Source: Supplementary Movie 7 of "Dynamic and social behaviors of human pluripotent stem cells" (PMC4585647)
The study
The authors use non-invasive time-lapse imaging and cell tracking to examine how human pluripotent stem cells behave in culture, during maintenance and during differentiation.

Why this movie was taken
It examines human embryonic stem cells (hESCs) in a medium meant for somatic cells. hESCs, as single cells and small groups, were mixed with smooth muscle cells (SMCs) at 5:1 and plated on collagen IV in smooth muscle growth medium (SMGS; 2 ng/ml bFGF, against 100 ng/ml in the usual stem cell medium). Thiazovivin was present for the first 30 min, then removed before imaging. hESCs were pre-labelled with the dye CFSE (green); SMCs were not labelled. CFSE marks which cells were loaded; it does not report pluripotency and is diluted by division. Single panel, green over a grey transmitted-light image. The general imaging protocol is one frame per 10 min for 96 h, with daily medium changes; the co-culture ran 8 days. The interval and span of this file are not stated, and there is no clock or scale bar. The hESC line (H1 or H9) is not stated for this movie.

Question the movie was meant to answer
How do the labelled hESCs, single or grouped, and the SMCs behave over time in this medium?

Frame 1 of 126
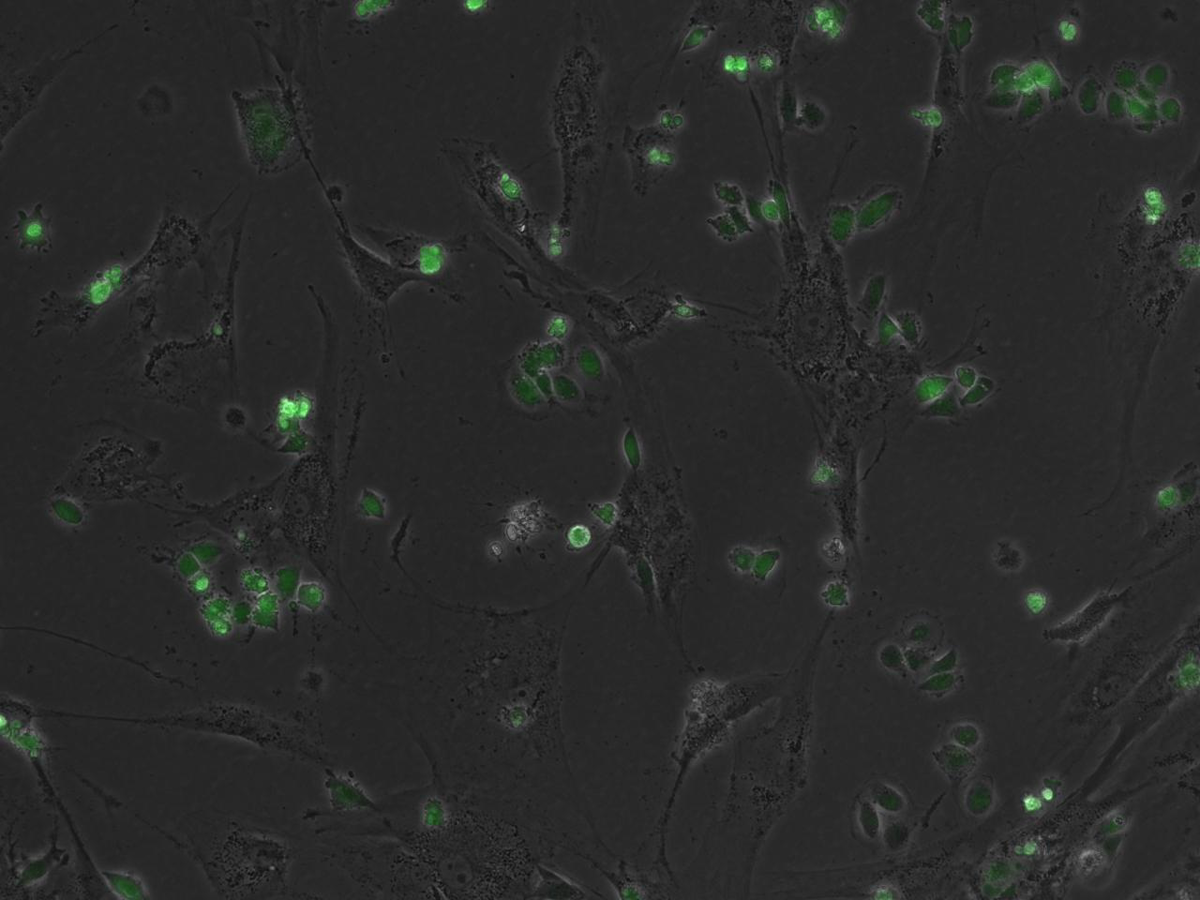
Two human cell types with different needs share a collagen IV surface here. The hESCs, marked by CFSE, are epithelial-like: in other work they survive best in E-cadherin-joined colonies, with strong bFGF signalling supporting self-renewal. Separated hESCs tend to die through ROCK-driven actomyosin contraction and blebbing, which thiazovivin blocks, but it has been withdrawn. The unlabelled SMCs are contractile mesenchymal cells that spread and crawl individually, and this medium is made for them. The experiment asks whether single or grouped hESCs can persist, divide or change behaviour with little bFGF and SMC neighbours.

At the start, the SMCs are well spread, with long processes and granular cytoplasm around the nucleus, and they leave much substrate open. Many hESCs have attached as small, compact cells, some alone but many in groups of about two to ten, with close borders that suggest early cell–cell adhesion. Others are round, bright and knobbly, often sitting on SMCs. These are probably dying or poorly attached, although rounding also concentrates dye in the light path, so brightness alone does not show death. One large, spread cell carries faint, grainy CFSE signal; it could be a flattened hESC or an SMC that acquired dye or labelled debris.

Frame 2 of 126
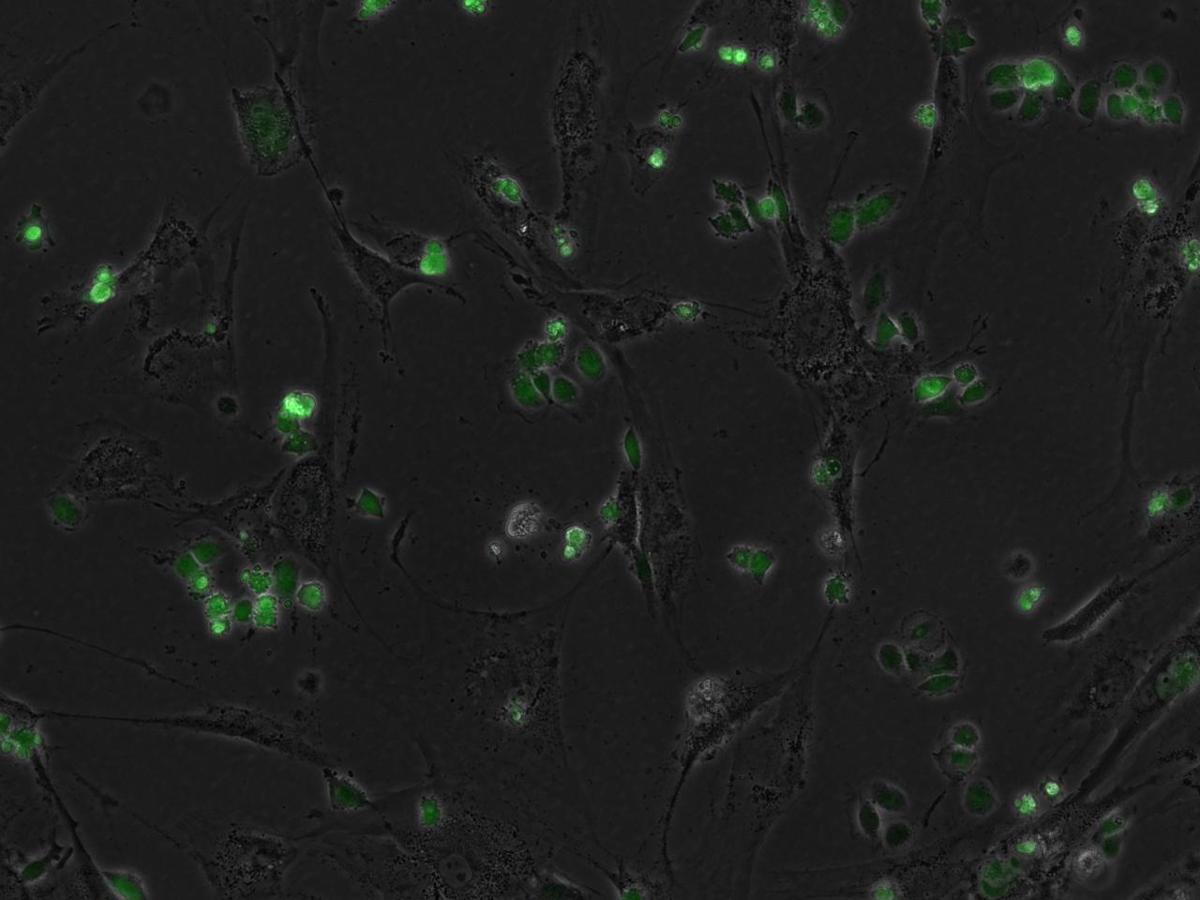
The attached hESCs are holding their places and contacts over this short step, while the loosely attached cells remodel their surfaces. In the compact groups, neighbours stay side by side with the same borders, as expected if cell–cell adhesion is holding them. A lone hESC in the open has changed its outline and put out a short protrusion, so at least some isolated cells still grip collagen IV and probe it.

The fastest change is in a round, CFSE-bright hESC, which goes from a smooth sphere to a body with one large and one small lobe. The unequal lobes fit actomyosin-driven blebbing, probably renewed after thiazovivin removal, better than symmetric cytokinesis, though two frames cannot exclude division. Knobbly cells in the groups also change their surface bumps, which shows active cortical contraction but not necessarily death.

Nearby, an unlabelled cell, presumably an SMC, pulls in its ragged projections and becomes a compact, granular ball; it may be dying, detaching or rounding for mitosis. Most SMCs remain spread.

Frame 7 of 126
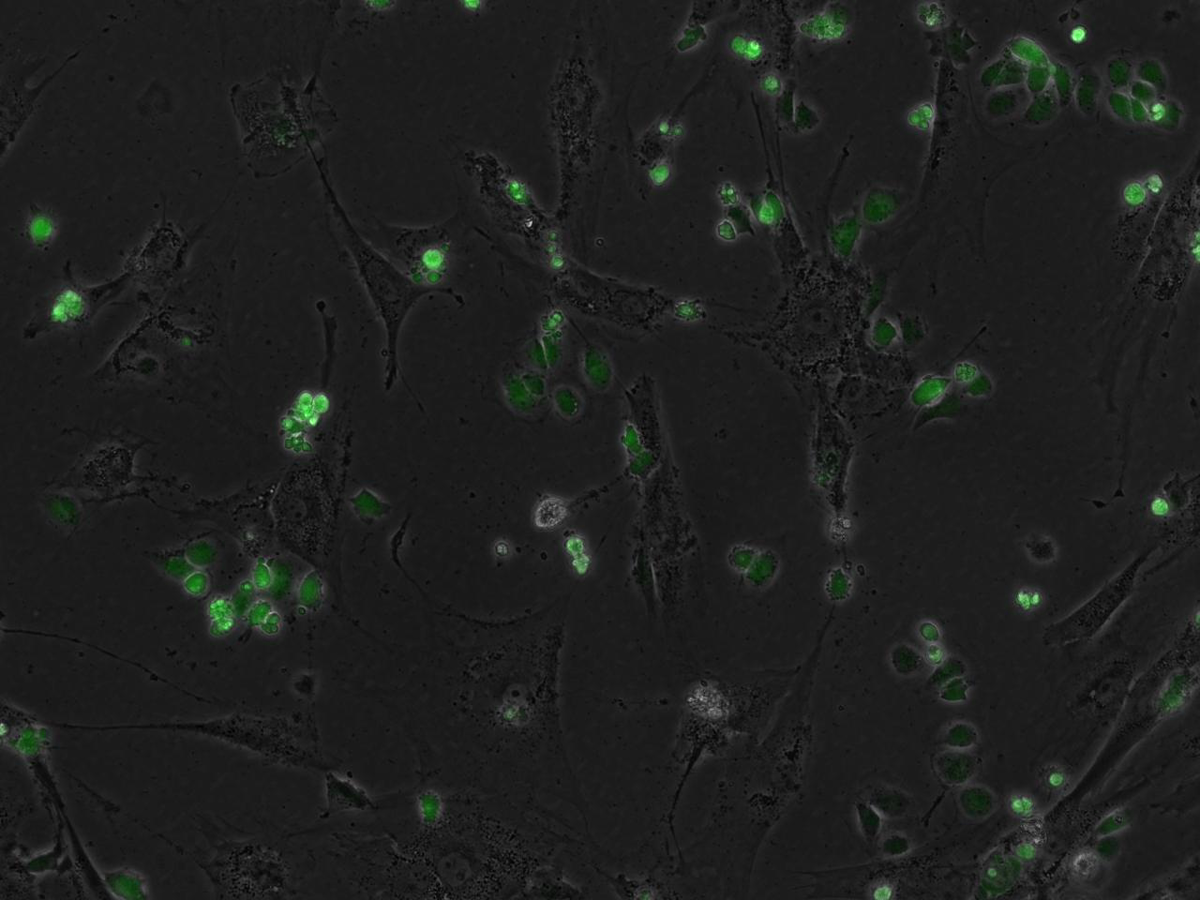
The hESCs are diverging in fate: blebbing is turning into breakup in some, while others stay attached. Beside one SMC, a bright, knobbly hESC splits into several round lobes, and an attached neighbour beneath it then rounds and blebs late in the interval. A two-lobed hESC on another SMC becomes one sphere with small CFSE-positive fragments, which looks more like apoptotic fragmentation than division. Renewed ROCK-driven contraction probably contributes.

Contact does not guarantee stability, since a compact group loosens into a chain with gaps. In another group, a bright, rounded cell gives way to flatter cells, through respreading or possibly division. A lone angular hESC remains attached throughout, so isolation is not immediately lethal.

SMCs keep crawling: one lengthens a process while another retracts. The unlabelled granular ball stays round and shrinks without dividing, which favours death over mitosis. The large CFSE-faint cell quickly loses most of its signal without visible division, suggesting thinning by spreading, dye leakage or lost debris.

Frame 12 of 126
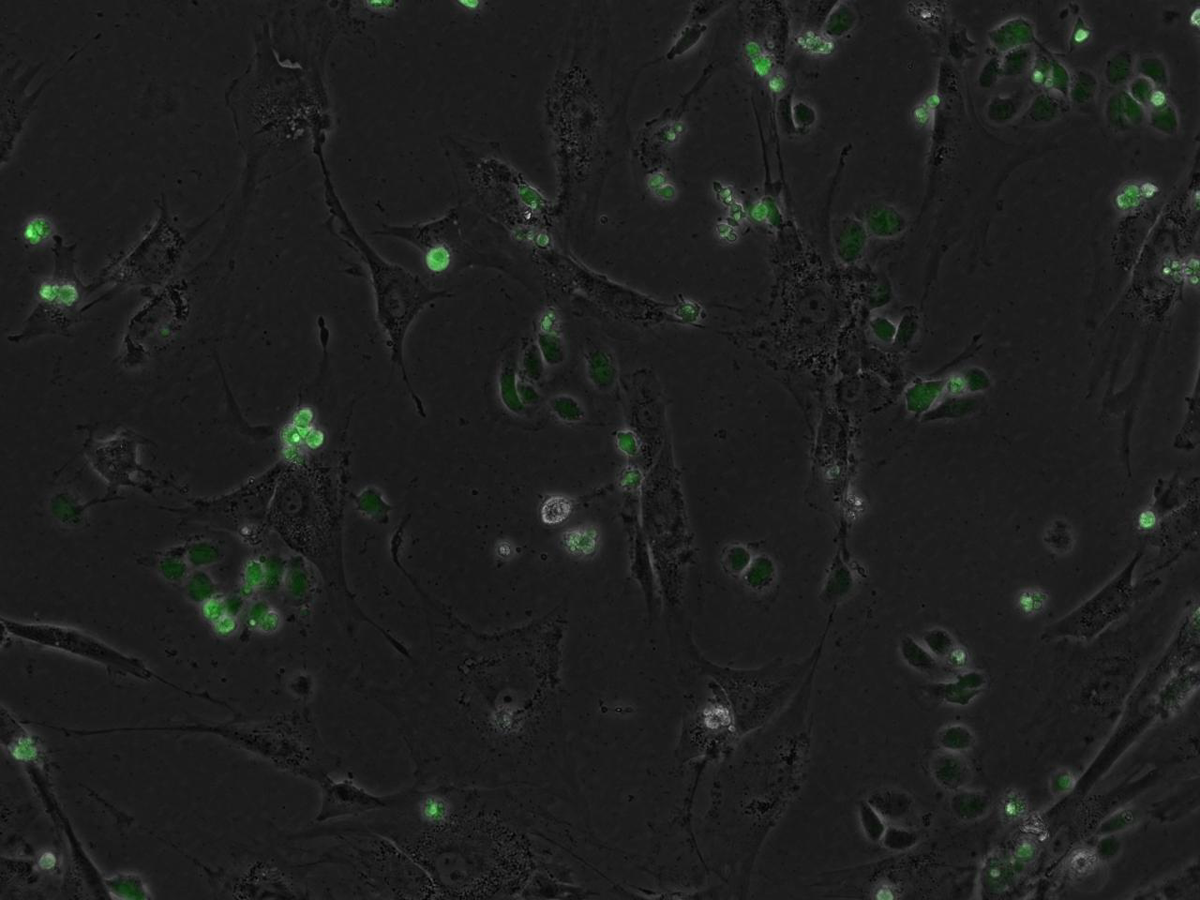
Blebbing continues to spread through the loosely attached hESCs, and it is more reversible than I first implied. One single hESC stays a smooth sphere for most of the interval, then abruptly becomes multilobed, consistent with cortical actomyosin contraction. On a nearby SMC, the sphere I read as apoptotic keeps its satellites until late, then appears as one slightly larger sphere without them. The satellites may have been blebs that retracted, though lost fragments cannot be excluded.

Two hESCs flattened against an elongated SMC become rounder, so SMC contact does not keep them spread. The attached pairs and larger groups mostly persist, and the angular lone hESC is still attached. Attached hESCs look dimmer without a matching rise in number, so flattening, dye loss or bleaching explains this better than dilution by division.

An SMC advances along its long leading process, its thick body entering behind it: typical mesenchymal migration, contrasting with hESCs that move their surfaces more than themselves.

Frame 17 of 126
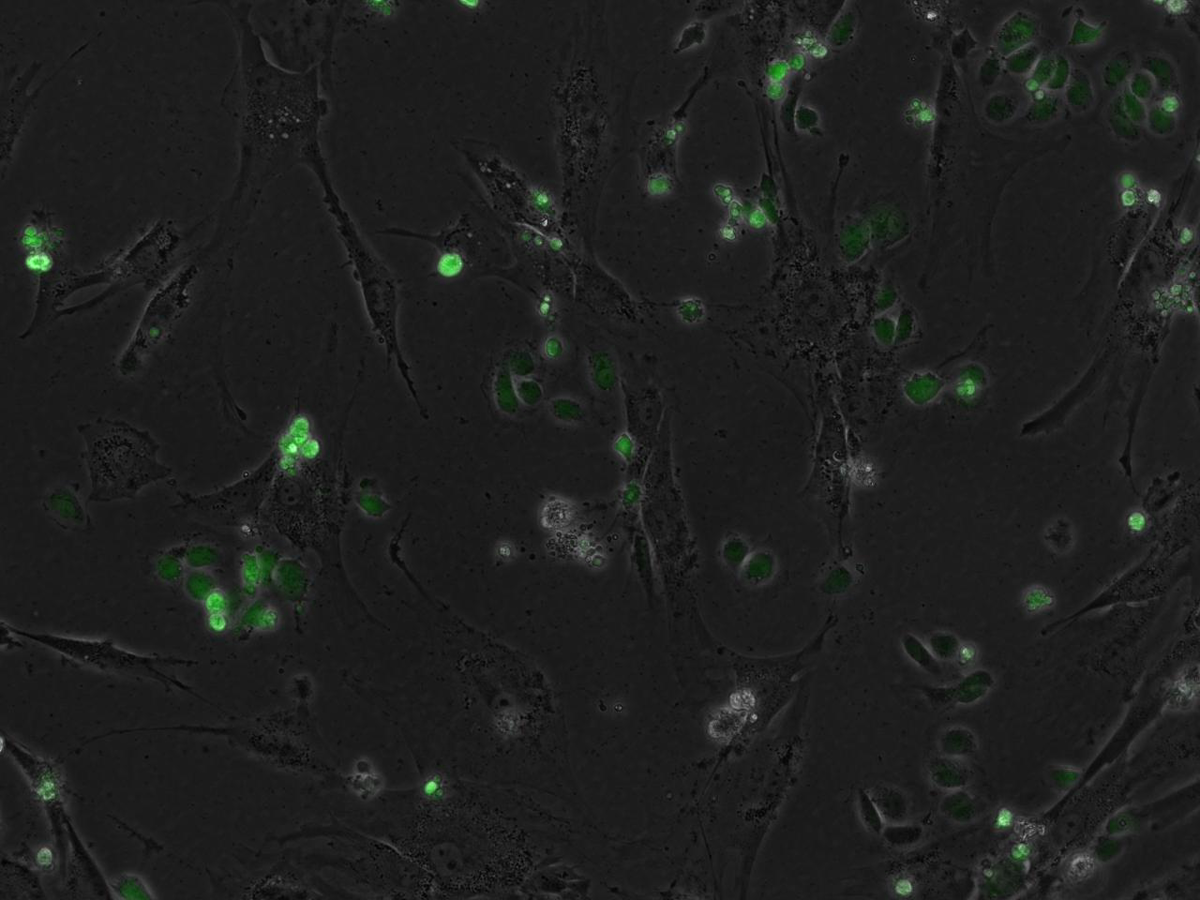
Cell death now appears to reach membrane rupture in at least one hESC. The knobbly cell beside the shrunken unlabelled ball first loosens, then abruptly loses nearly all its CFSE and remains as a colourless heap of granules. CFSE binds intracellular proteins, so such sudden loss fits leakage through a ruptured membrane after apoptosis; division would leave dye in two daughters. On an SMC, another hESC breaks into scattered labelled fragments.

Attachment still separates the survivors. The compact groups mostly persist, and one bright, rounded hESC beside a large group spreads into a flat, angular, dimmer cell, so rounding need not be terminal. Some groups still shed or round up members.

The large cell that began with faint CFSE respreads into a broad, crawling sheet, which favours an SMC that had picked up dye or debris over a flattened hESC. Other SMCs extend processes. By contrast, a small spread cell at the end of an SMC suddenly rounds and blebs, probably dying; it carried clear CFSE in the first frames and lost it while still spread, so it is more likely an hESC than an SMC. An unlabelled granular sphere becomes two bumpy bodies; this could be blebbing cytokinesis or apoptotic breakup, and respreading would distinguish them.

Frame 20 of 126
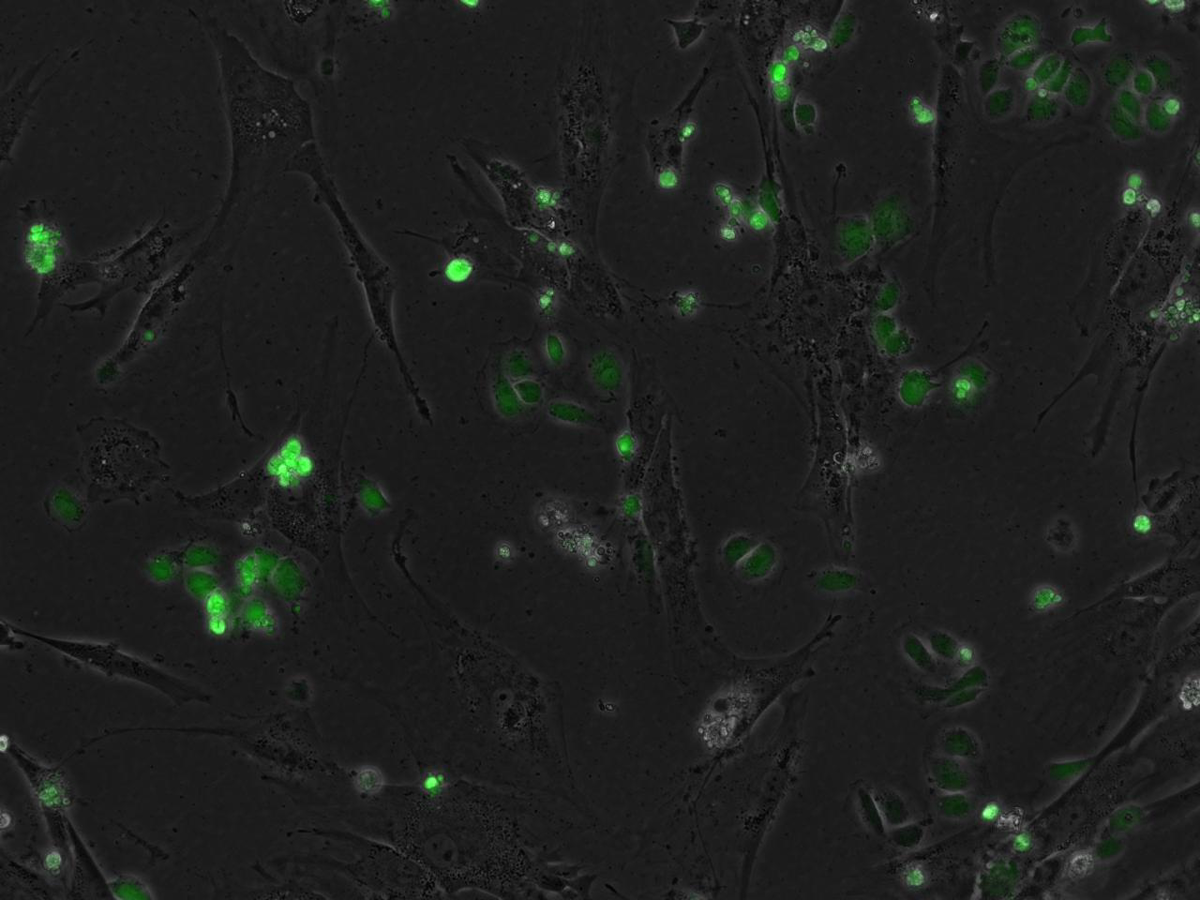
Late-stage breakdown is separating more clearly from survival. The unlabelled cell that had formed two bumpy bodies does not yield two respreading daughters. The bodies merge into one broad, granular, less refractile mass, which weakens my cytokinesis reading and fits apoptotic breakup followed by loss of membrane integrity. The shrunken unlabelled ball near the ruptured hESC likewise loses its refractile outline and slumps into a granular heap. In the bright hESC cluster near one SMC, a remaining smooth body quickly becomes lobed, probably through the same contractile blebbing, but keeps its CFSE, so it has not clearly ruptured.

Some attached hESCs instead increase their grip. A rounded cell beside a small group flattens into an oval, and a lone cell below an SMC process stretches into a spindle, so low bFGF does not immediately prevent spreading. The compact groups persist. CFSE rises by about two thirds across the whole field, mostly in one step, which must come from imaging because cells cannot regain dye. SMCs keep remodelling, with one broad cell drawing in its upper sheet.

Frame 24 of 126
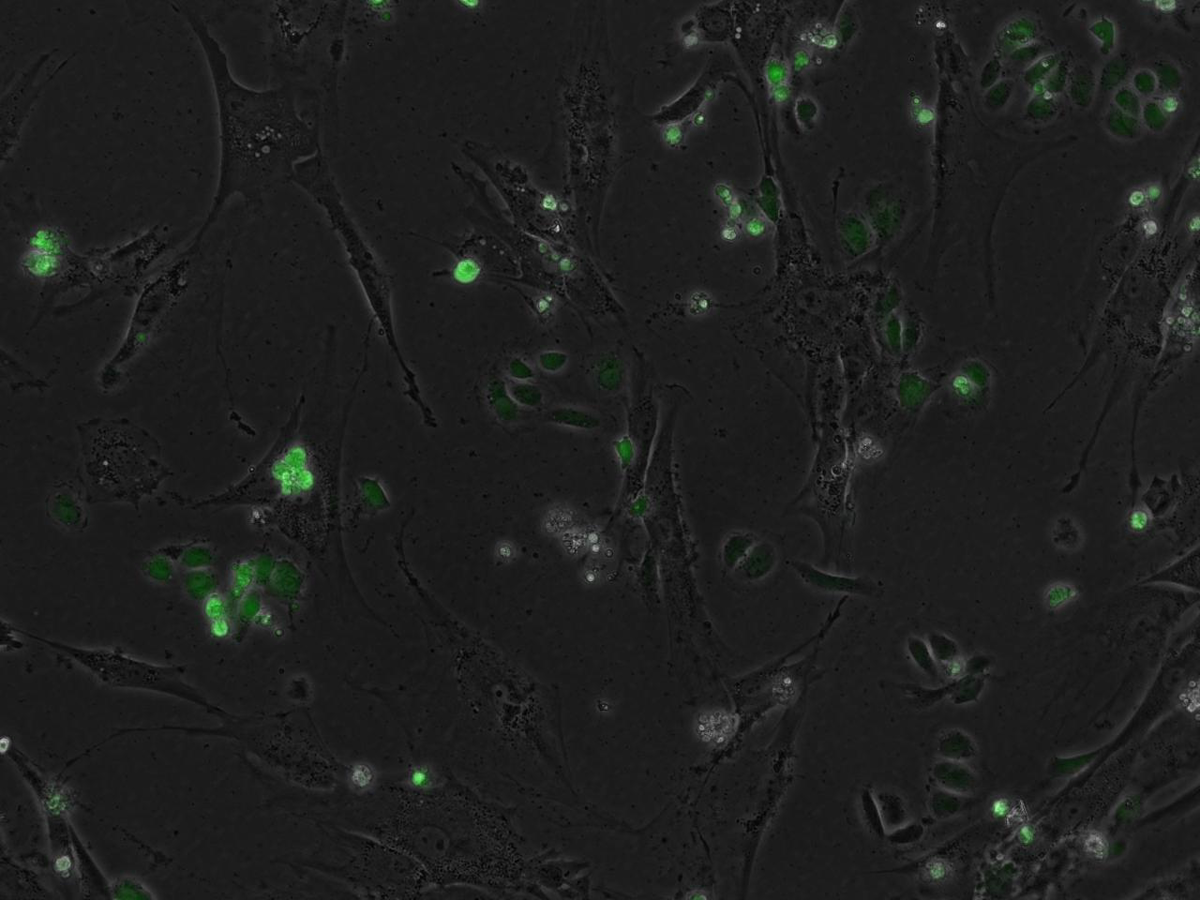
The attached hESCs are becoming more motile without clearly dividing, so the low-bFGF medium still permits adhesion and cytoskeletal remodelling. The lone spindle below an SMC process keeps lengthening along the substrate and tapers at its ends. In the small group beside the central SMC, an upright hESC turns sideways while its neighbours stay nearby. Another column loosens into longer cells lying side by side. Probably protrusion and traction now compete with cell–cell adhesion, but elongation alone is not evidence of differentiation.

The blebbing clusters on and near SMCs keep reshaping their lobes but retain CFSE, so much of their membrane probably remains intact. Attached hESCs dim again across the field, without a matching rise in number, which fits imaging or dye loss rather than division.

A small angular cell near the upper SMCs abruptly rounds into a granular ball, probably dying. It carried clear CFSE in the first frames and had since faded, so it is an hESC rather than an unlabelled cell, and a faded label no longer excludes hESC origin. The broad granular mass on an SMC separates into two again, without either piece clearly respreading; loose debris drawn along by the SMC is plausible, though my "merging" was not lasting.

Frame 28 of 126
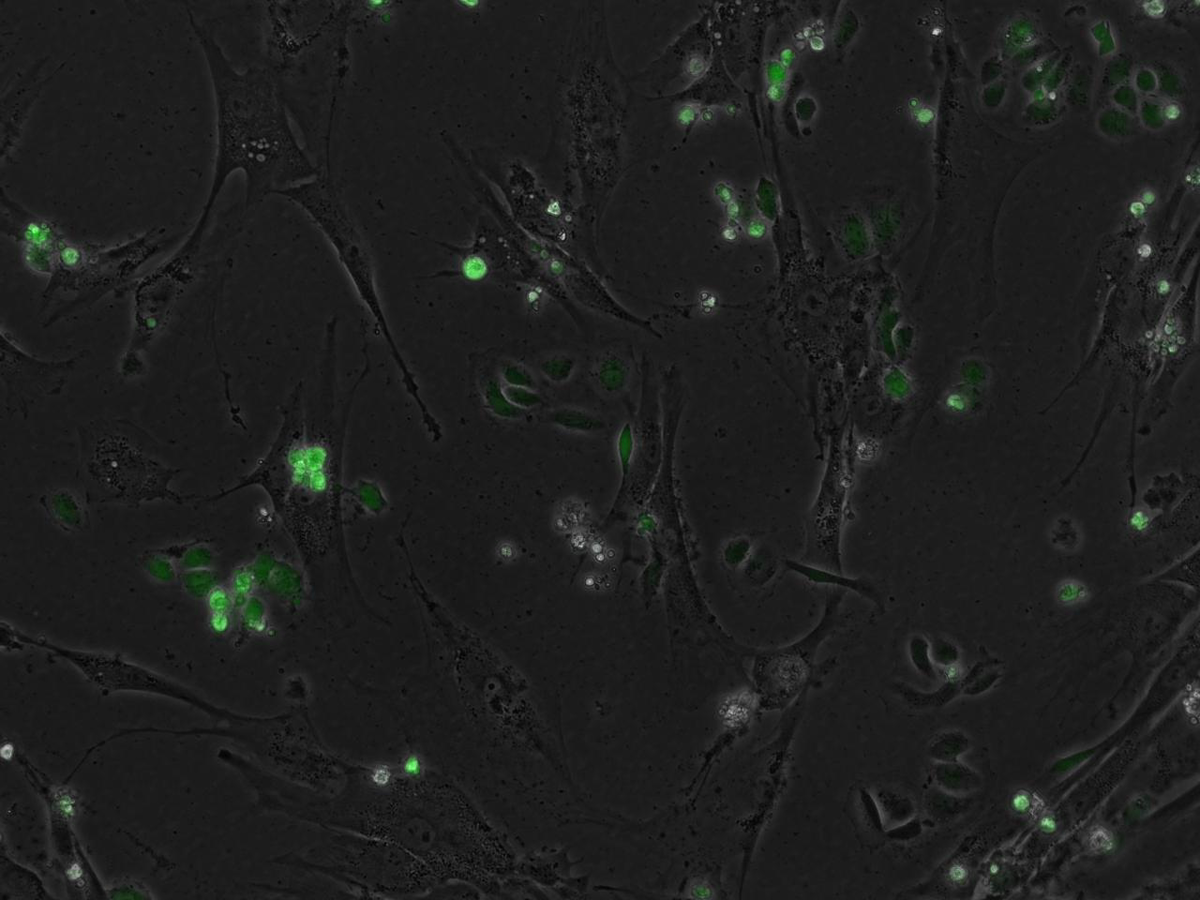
Some attached hESCs are taking on an elongated, bipolar form, while weakly attached ones keep breaking down. The oval hESC lying along the central SMC stretches steadily into a tapered spindle parallel to that cell's edge, and the lone spindle near the SMC process sharpens into two points. Contact guidance along SMCs and traction on collagen IV probably contribute, but shape alone cannot show differentiation. Elsewhere, two spread hESCs beside the tall SMC draw in and become compact, so grip is still reversible. The main groups persist without a clear division.

The lobed cluster on the left-hand SMC comes apart quickly: smaller lobes separate, one rounds up farther along the SMC, and the remaining body turns grainy and loses CFSE. This favours apoptotic breakup with partial leakage over reversible blebbing. By contrast, the cluster on the SMC above the large group only rearranges its lobes and stays strongly labelled.

SMCs keep crawling, one extending a broad, blunt process. The two granular masses shift as the associated SMC changes shape, supporting passive transport.

